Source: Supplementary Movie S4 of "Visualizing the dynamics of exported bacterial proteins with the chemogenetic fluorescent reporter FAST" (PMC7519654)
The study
The authors fuse FAST, a small protein tag that fluoresces when it binds an added dye (fluorogen), to bacterial surface proteins, and image where the tagged proteins are in living cells. In E. coli the tag is fused to the outer-membrane anchoring part of intimin.

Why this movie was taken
It is the brightfield companion to a TIRF fluorescence movie of intimin-FAST, and shows the cells themselves. E. coli MG1655 carrying the intimin-FAST plasmid, taken from a stationary-phase culture, grow as microcolonies on an LB agarose pad at 37 °C with 20 µM of the membrane-permeant fluorogen HBR-3,5DM. Single greyscale panel, with no fluorescence channel; images are reconstructed from a brightfield z-stack, and bacteria appear as bright rods on grey. One frame every 5 min; the green clock runs from 0 to 360 min. How long after seeding 0 min falls is not stated. No scale bar.

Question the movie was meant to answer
How do the cells and microcolonies grow, and do cell shape, size and arrangement change over the recording?

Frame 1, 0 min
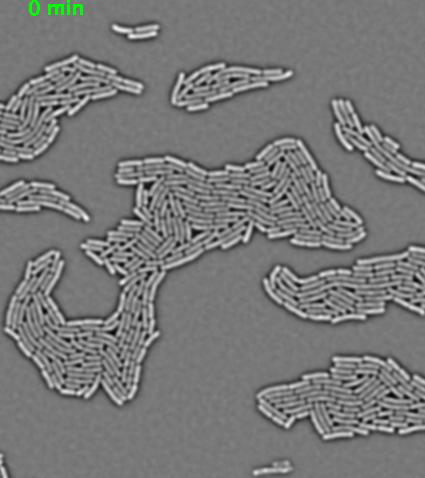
Each rod is an E. coli cell growing on nutrient agar. Such cells normally elongate by inserting new peptidoglycan along their side walls, then build a septum at midcell and split in two. Daughters cannot swim away on a pad, so every lineage stays together as a clonal sheet, and each cell pushes on its neighbours as it lengthens. These cells also carry intimin-FAST in the outer membrane, but brightfield shows only the cell bodies, so this movie tests how growth, cell size and packing proceed while the tag and fluorogen are present.

At clock 0 the population is already well out of stationary phase: most microcolonies hold dozens to more than a hundred cells in what looks like a single layer. Neighbours lie side by side in aligned patches, with small triangular gaps where patches of different orientation meet, as expected when stiff rods grow and push. The lobed central colony probably formed by the merging of several lineages. A few groups contain only about three cells. They may descend from cells that left lag late, since exit from stationary phase is known to vary from cell to cell, or they may be growing slowly. The open agar between colonies leaves room to expand.

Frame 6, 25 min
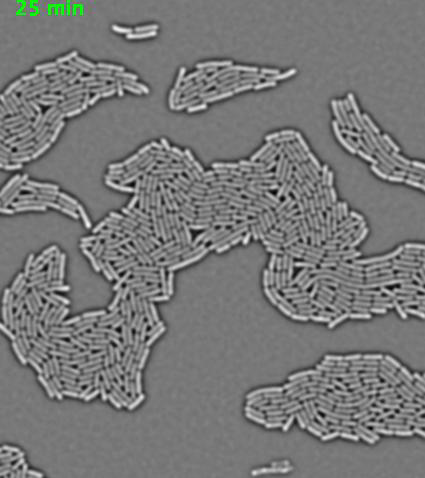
The microcolonies keep expanding, but slowly: even the isolated ones, such as the wedge-shaped colony near the three-cell group, gain far less than double their area in 25 min, roughly the time *E. coli* needs to double in fresh LB at 37 °C. Interior rods also look shorter on average, so divisions are probably outpacing elongation. That is the known response when growth slows, perhaps here from local depletion of nutrients or oxygen; plasmid burden or the fluorogen could contribute, and there is no control to separate them.

Growth pressure also breaks up the aligned patches. In the neck joining the central and U-shaped colonies, lengthwise files buckle into crosswise cells, and single cells are pushed out into the bay. The central colony meets its right-hand neighbour at about 15 min and is fused to it by 25 min, so this sheet now clearly mixes lineages.

The upper three-cell group has not grown measurably, so it now looks stalled or dormant rather than simply late out of lag.

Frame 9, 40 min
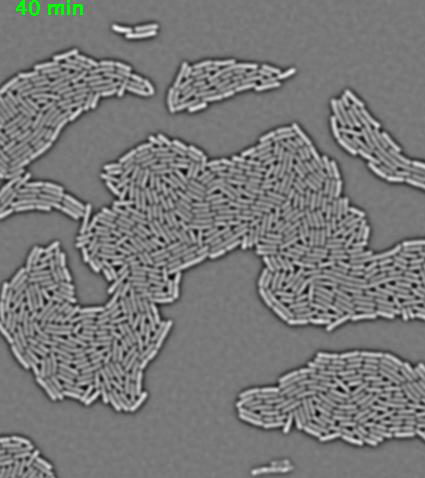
Growth is slowing further, and much of what remains goes into filling space and reorienting neighbours. In the central colony, cells crowd into the large triangular void between aligned patches until only a sliver is left, and the cleft between its two left lobes narrows. At the neck, by contrast, edge cells are pushed into the bay and small gaps open behind them.

The arc-shaped colony on the left advances into the central one. Its end cell swings past upright and is squeezed against the neighbour's flank, as expected for a rod pushed from behind against a barrier. The arc also joins the colony above it.

Interior rods look shorter and their joints more numerous, consistent with divisions continuing as elongation falls. The isolated wedge colony gains only about 6% in area in these 15 min, mostly by thickening, and so slows along with the crowded colonies despite open agar around it. Depletion caused by crowding alone therefore looks less likely; a pad-wide limit or a return toward stationary phase is possible. The three-cell group remains unchanged.

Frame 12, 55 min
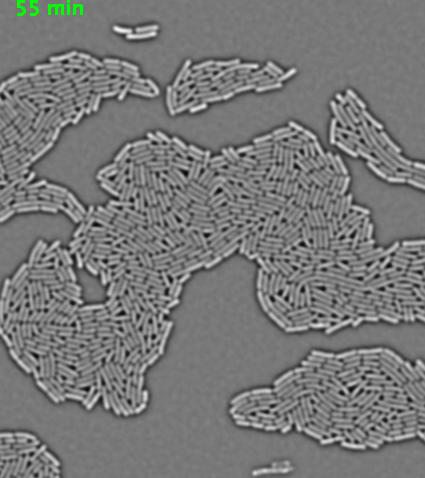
Slow growth is still pushing the connected microcolonies outward, and it now closes the space between them. The left arm of the U-shaped colony and the left lobe of the central colony advance toward each other until they meet or nearly meet, turning the bay beside the neck into an almost enclosed pocket. On the neck's other side, cells swing out of the stepped ledge and line the margin, so the edge smooths as growth relieves pressure into free space. Where the upper margin is concave, a pair of cells is instead squeezed outward, tilted to the edge. The arc bends more steeply against the central colony, like a file buckling when its end is blocked.

The wedge colony barely lengthens while the tip of the lower colony advances by roughly half a cell length. Colony size amplifies edge displacement, but this still suggests uneven growth rather than complete pad-wide exhaustion. The three-cell group remains inactive.

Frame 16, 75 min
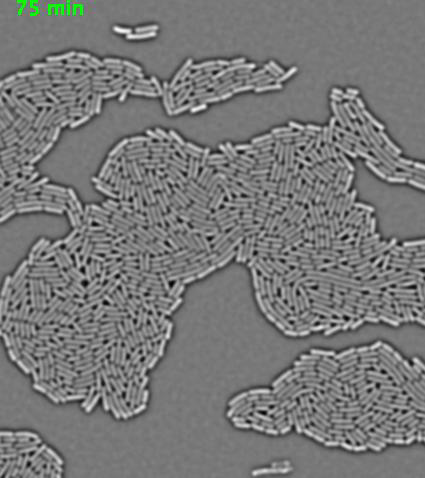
Growth pressure has been building around the pocket between the U-shaped and central colonies, and it is now released in a sudden rearrangement. The pocket narrows gradually until 65 min, then fills within the next 5 min with jumbled rods separated by many small gaps, while the colony's outer margin barely moves. Such slow-growing cells could not have made enough new biomass in that time, so neighbours must have slid and rotated inward, dispersing one large void into many small ones. The trigger was probably mechanical yielding of compressed cells, perhaps helped by capillary pull in the liquid film. By 75 min the cells have packed only slightly better.

Elsewhere, contacts spread: the central colony reaches the strap-shaped colony on its right at about 65 min and joins it, and the strap's free tip now carries short crosswise cells. The upper-left colony's tip meets the wedge, and its end cells tilt as they abut it. The wedge itself hardly enlarges, and the three-cell group remains inactive.

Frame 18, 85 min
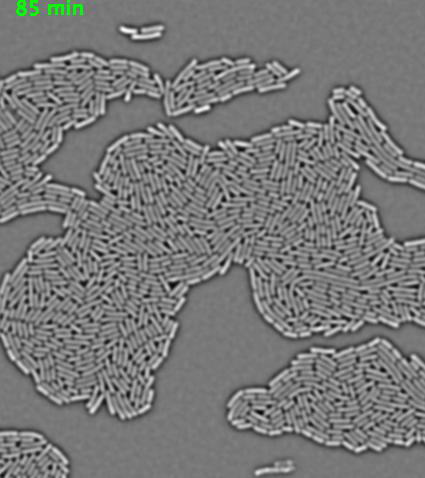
The microcolonies hardly change from 75 to 80 min, then many rearrange together by 85 min, so slow growth is again followed by a sudden slip. The arc's bent end gives way: the steep cells pinned against the central colony become a compact crosswise block, the triangular void behind them disappears, and the arc's lengthwise files now butt straight into its neighbour. The cleft beside the left lobe narrows too, while new gaps open among rods inside that lobe and edge cells splay out under the neck. Existing cells are therefore being repacked, with little new biomass.

The inactive three-cell group also shifts by part of a cell length without touching any colony, while some colonies barely move. Uniform stage drift cannot explain that difference. Slight pad deformation or liquid-film flow probably helped trigger the slip, which makes an external contribution to the jump after 65 min likelier than growth pressure alone. Cell length does not change clearly, and the wedge barely enlarges.

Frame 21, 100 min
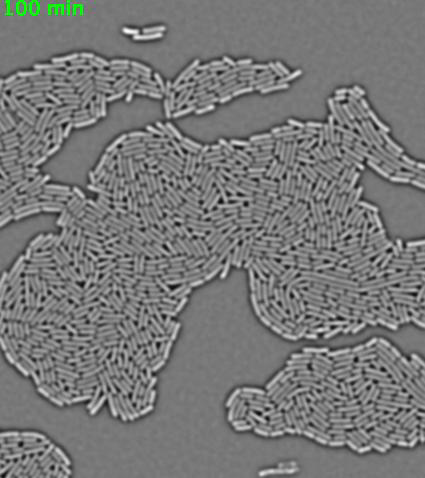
The sheet settles after the 85 min slip, and nearly all of this interval's movement comes as a smaller slip by 90 min in the opposite sense. The central sheet moves back against the arc by up to about half a cell width within 5 min, pushing the arc's crosswise end block with it, and the block's upper corner cell tilts outward. From 90 to 100 min most cells hardly move. One flank cell of the left lobe now points across the mouth of the cleft, nearly sealing off a small pocket. The central sheet probably overcomes the few files opposing it because it adds up growth from many more cells, but so quick a return also fits elastic or liquid-film relaxation after the earlier slip.

Local packing does not improve everywhere: small gaps open in the colony interior and in the lower colony, and a neck cell splays into free space. The central colony's upper bulge closes almost to contact with the wedge, which barely enlarges.

Both small inactive groups slide by 90 min without visible growth, opposite to the sheet, while the lower colony's tip shifts only slightly, with the sheet. This again favours passive transport by film or pad. Typical cell length shows no clear change, and the upper three-cell group remains inactive.

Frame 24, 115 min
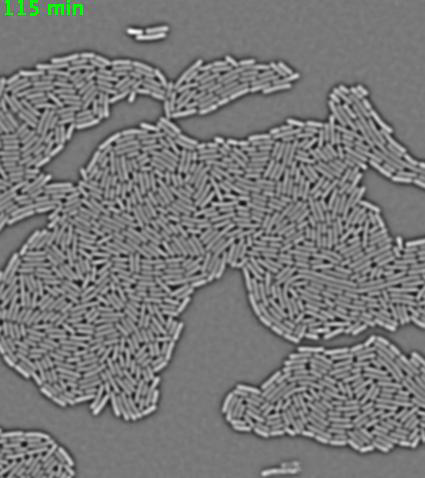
A further sudden slip carries the sheet toward the arc, and slower adjustment then completes two contacts. From 100 to 105 min the central colony and its left lobe shift by about a quarter of a cell length, after 10 min of near stillness. The small pocket between the arc and the left lobe is still open then, but its bordering cells swing steeper, and by 110 min it is gone. Cells from both sides now abut without a gap, and the arc's crosswise end block is driven further back. The central colony's upper bulge also reaches the wedge's lower corner, so the strip of bare agar below the upper-left colony is almost enclosed.

Protruding edge cells fold back against their colonies: one at the neck, plus one on the wedge's lower flank and one at its free tip. The wedge has not lengthened, so growth pressure explains this poorly there; capillary pull from the liquid film is a likelier guess. At 105 min both small inactive groups again shift without growing, opposite to the sheet and to the lower colony's tip. Film or pad movement therefore probably shares in this slip, as at 85 and 90 min. Cell length does not clearly change.

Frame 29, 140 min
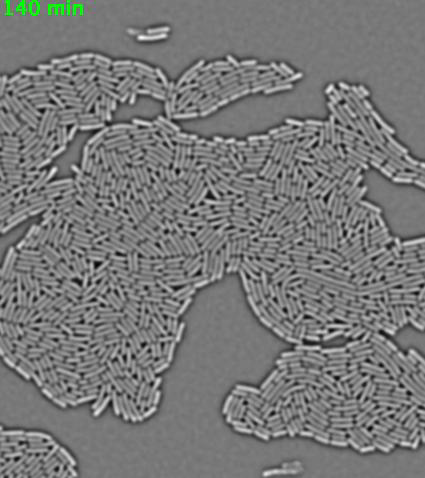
The central sheet moves into the remaining bare agar partly in short slips, and it now links up on two more sides. Its upper-left bulge advances little until it jumps by about a quarter of a cell length between 125 and 130 min. It then edges forward until it touches or nearly touches the upper-left colony at 140 min, cutting the bare strip between them into two pockets. The inactive groups do not move during the jump, so this one looks like yielding within the sheet rather than movement of the whole film or pad. The lower colony shifts slightly the same way, and it and the right-hand part of the sheet close most of their channel, leaving only small slits.

The last 5 min include another small slip: the arc's upper corner cell swings outward and its files tilt. Meanwhile, triangular voids widen inside the sheet and persist, so part of the advance comes from cells moving apart rather than from new biomass. The wedge barely enlarges, and cell length does not clearly change.

In the inactive three-cell group, the left cell loses contrast between 120 and 125 min and stays faint. It may have lost cytoplasm through envelope failure, so death is possible, but tilting out of focus could look similar.

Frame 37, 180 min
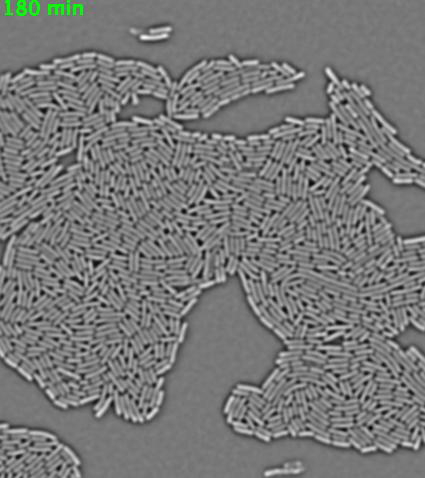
The sheet is now mostly sealing its narrow gaps, while growth into open agar has almost stopped. The pocket between the upper-left and central colonies closes in small steps to a remnant by 180 min: the central shoulder moves in from one side, and cells at the pocket's corners swing round to lie along its margins. The slit between the arc and the left lobe narrows too. The right-hand part of the sheet and the lower colony seal most of their channel, so the sheet takes in another colony.

By contrast, the bay under the neck, the lower colony's free tip and the wedge barely change. Closing a slit needs little new biomass, so slow residual growth plus sliding, perhaps with capillary pull from the liquid film, could suffice. Near-arrest by a pad-wide limit remains plausible. At the strap's tip, one cell is pushed out lengthwise from its file between about 155 and 175 min.

A rod inside the sheet is also damaged, it seems. Where the central and right-hand colonies join, one rod abruptly loses contrast between 160 and 165 min and stays faint. In the companion fluorescence movie it is a dark bar among fluorescent neighbours until 160 min, and by 170 min the bar is gone. Envelope failure would fit, though a change in depth is possible. Interior voids persist, and cell length shows no clear change. The faint cell in the three-cell group has not recovered, which fits lasting damage better than a brief tilt.

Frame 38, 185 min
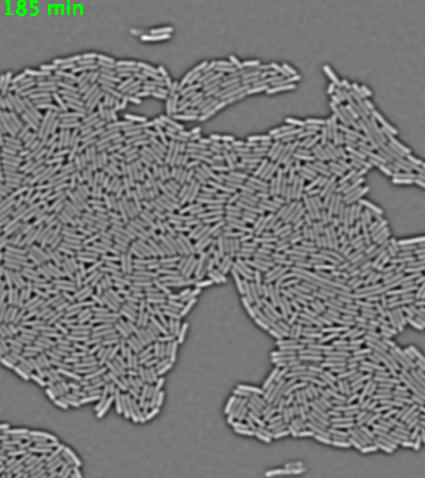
The connected sheet abruptly pulls together after a long spell of gradual sealing. Within 5 min its central band, from the left lobe across the central colony to the right-hand colony, moves toward the arc by up to about half a cell length. The slit between the arc and the left lobe disappears, along with the gap above it beside the upper-left colony. Several large interior voids also collapse or shrink. At the neck, upright edge cells fold into an oblique stack as the right-hand colony's flank moves into the bay by nearly half a cell length, while the bay's opposite wall moves less.

The sheet's free margin on its far side retreats from the open agar in the same direction, while the lower lobes' outer margins and the wedge stay put. Growth alone would push free margins outward, so this looks like consolidation of existing cells. Capillary attraction in a thinning liquid film, or pad deformation, is the likelier cause. Both inactive groups shift slightly the other way, which argues against uniform stage drift.

Some voids persist, and a few cells are squeezed outward, including one tilted cell on the central colony's upper margin. Cell length does not clearly change.

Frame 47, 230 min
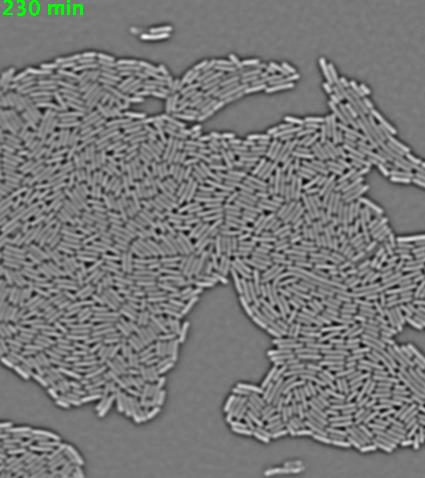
The sheet has settled into a nearly jammed state, with very little new growth. Inside the central colony, most cells keep the same neighbours and orientations for 45 min and many voids persist, so the contraction at 185 min led to neither lasting flow nor complete packing. The free margins of the wedge and lower lobes barely move, as expected if most cells are approaching stationary phase.

The changes are local. At the neck, the slit behind the oblique edge cells closes, mostly by 210 min, leaving a smoother margin. At the strap's free tip, cells slide outward and the end cell turns more upright by about 200 min. The remaining pocket beside the wedge narrows slightly. These could reflect residual elongation or relaxation after the slip.

Cell length does not clearly change. Softer cell outlines at 230 min, strongest in the left of the sheet, probably reflect focus rather than lysis. The inactive groups still do not grow.

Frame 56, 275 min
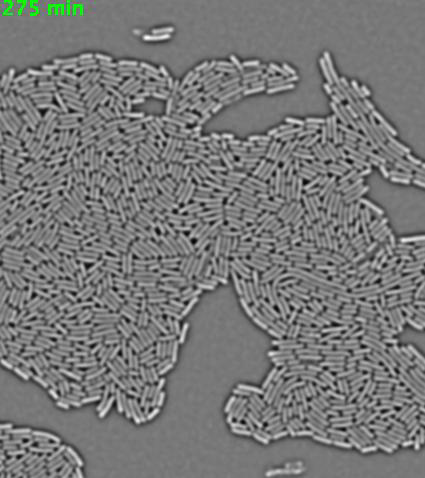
The connected sheet is now essentially arrested. Across most of the central colony, cells keep the same neighbours, orientations and apparent lengths for 45 min, and the wedge's free tip and the lower lobes hold their margins despite open agar nearby. This fits cells entering or already in stationary phase, with nutrient depletion a plausible but untested cause. Because the halt affects edge cells as well as packed interior ones, jamming alone cannot explain it.

The remaining movement is small and local. The strap's tip cells slide outward by roughly half a cell length, cells at the wedge's lower corner turn more upright, and a triangular void within the upper-left part of the sheet opens wider, mainly by 250 min. Relaxation or liquid-film forces could do this with little new biomass.

Cell outlines are crisp again from 240 min, supporting a focus origin for the softness at 230 min rather than lysis. The faint cell in the upper inactive group stays faint, consistent with lasting damage.

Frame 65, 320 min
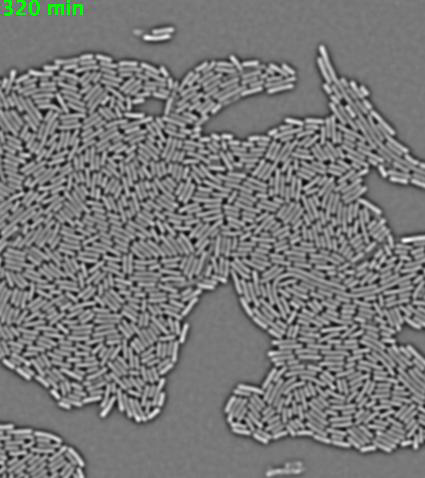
The sheet stays arrested through this interval: most cells keep the same neighbours and orientations, and the lower lobes and free margins gain almost nothing. The wedge's tip even draws back slightly.

Throughout the sheet, in the lower colony as much as in the centre, gaps between cell ends become more numerous and darker from 300 min and persist to 320 min. Dark gaps take up about 10% of the area at 275 min and 12% at 320 min, without the margin moving outward. Cells may be shortening slightly, as *E. coli* is known to do by dividing with little growth on entering stationary phase, or losing water as the pad dries; a change common to all colonies would suit either. Sharper focus after a soft view at 290 min could exaggerate the gaps, but the contrast of the inactive cells nearby does not rise with it, and no single cell is clearly seen dividing.

The strap's tip is the main exception. Its end cells slide outward by a fraction of a cell length, and gaps open between the files behind them, so sliding explains much of this extension. The inactive groups do not grow, and the faint cell stays faint.

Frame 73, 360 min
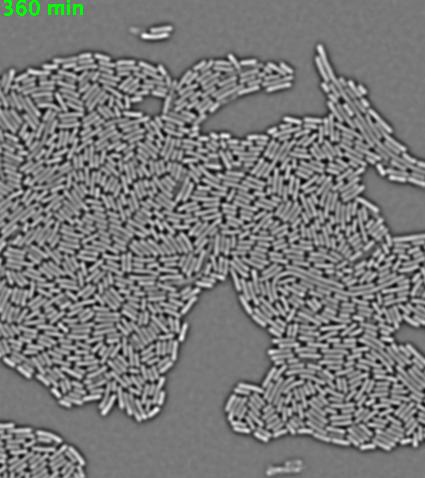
The sheet ends the recording arrested, and the late changes are in single cells rather than in growth. Most cells keep their neighbours and apparent lengths, and even the strap's tip stops sliding outward. The dark gaps between cell ends spread further in every colony, to about 15% of the sheet's area, so the loosened packing is not just a brief focus effect, though slight cell shrinkage and drying remain unresolved.

Several rods lose contrast in the last 20 min. The clearest, in the central colony's interior, drops abruptly between 340 and 345 min and keeps fading to 360 min, while most of its neighbours remain sharp and do not fill its place. Others fade more weakly from about 345 to 350 min in the upper-left part of the sheet and near the U-shaped colony's lower margin. In the companion fluorescence movie a rod-shaped signal appears over the clearest one at about 340 to 345 min. Envelope failure, with loss of cytoplasm and more fluorogen bound inside, would fit both views; a cell settling onto the glass could also brighten, and neither movie confirms death.

At the contact with the right-hand colony, a very bright edge cell becomes much less contrasted between 325 and 335 min, and its end now meets the central colony's flank. It probably slid or settled into the notch, since it remains a distinct rod. The inactive groups still do not grow.

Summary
*E. coli* rods elongate, divide and stay beside their sisters, so each lineage spreads as a one-cell-thick sheet whose growth pushes and reorients neighbours. At 0 min the microcolonies are mostly separate, with long rods in aligned patches. By 75 min they have expanded and begun to fuse, and the rods are shorter and packed in smaller, more varied patches; growth is known to break such colonies into microdomains (PMC6180060). Expansion is already slow in the first 25 min (covered area up by about 17%) and keeps slowing: the isolated wedge gains about 12% in area by 25 min, 27% by 75 min and almost nothing after about 175 min. Contacts and sealing of narrow gaps continue to about 180 min, merging most colonies into one sheet.

Sudden slips at 65–70, 85, 90, 105, 130 and 185 min repack existing cells faster than growth could, probably through mechanical yielding helped by liquid-film or pad forces. From about 230 min the sheet is nearly arrested, even at edges facing open agar, which fits entry into stationary phase; nutrient or oxygen limitation is a plausible cause. From 300 min more gaps separate cell ends in every colony, and several cells lose contrast late. The three-cell group never grows.

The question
The movie answers this partly. Colony behaviour is clear: separate colonies at 0 min become a fused sheet by 230 min, and its outline hardly differs at 360 min. Arrangement changes clearly too, from long aligned files at 0 min to small, differently oriented blocks by 75 min. Cells remain rods but look shorter, most visibly between 0 and 75 min; further slight shortening by 360 min is likely but could partly reflect drying or focus. Cell length and single-cell growth rate were not reliably measurable in the packed sheet, there is no scale bar, and colonies cross the field's edges. Without an untagged or fluorogen-free control, effects of intimin-FAST or HBR-3,5DM cannot be judged.

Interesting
1. Growth stops while open agar remains (230 to 360 min), so crowding alone cannot explain it. A pad-wide limit such as nutrients, oxygen or drying is plausible. So is light damage, because the same cells were also imaged by TIRF: blue excitation is known to arrest *E. coli* growth (PMC7193368), although the dose here is unknown. In the companion brightfield movie with another fluorogen, HBRAA-3E, colonies starting from far fewer cells slow from about 120 min but spread rapidly again after 240 min, with longer cells, so arrest is not inevitable for this strain. I am confident of the arrest, not its cause. Fresh medium or air supplied to arrested colonies, plus tag-free, fluorogen-free and laser-free controls, would test this.

2. The sheet slips abruptly, most strikingly at 185 min, when it moves up to about half a cell length, voids collapse and a free margin retreats. At 85, 90 and 105 min the detached inactive groups move too, sometimes opposite to the sheet, which points to the film or pad; at 130 min they do not. Capillary pull or pad deformation may therefore add to stored growth pressure. I am fairly sure the slips are real, unsure of the force. Beads in the pad, humidity control and faster imaging could separate these.

3. The three-cell group stays inactive for six hours; one of its cells fades at 120–125 min, a rod inside the sheet at 160–165 min, and several more after 340 min. The inactive cells could be dormant or dead, and the fading cells may have lysed; in the fluorescence companion a rod-shaped signal appears over the clearest late one as it fades. I am sure of the lack of growth, moderately sure of damage. Propidium iodide, a membrane-potential dye and transfer to fresh medium would tell.

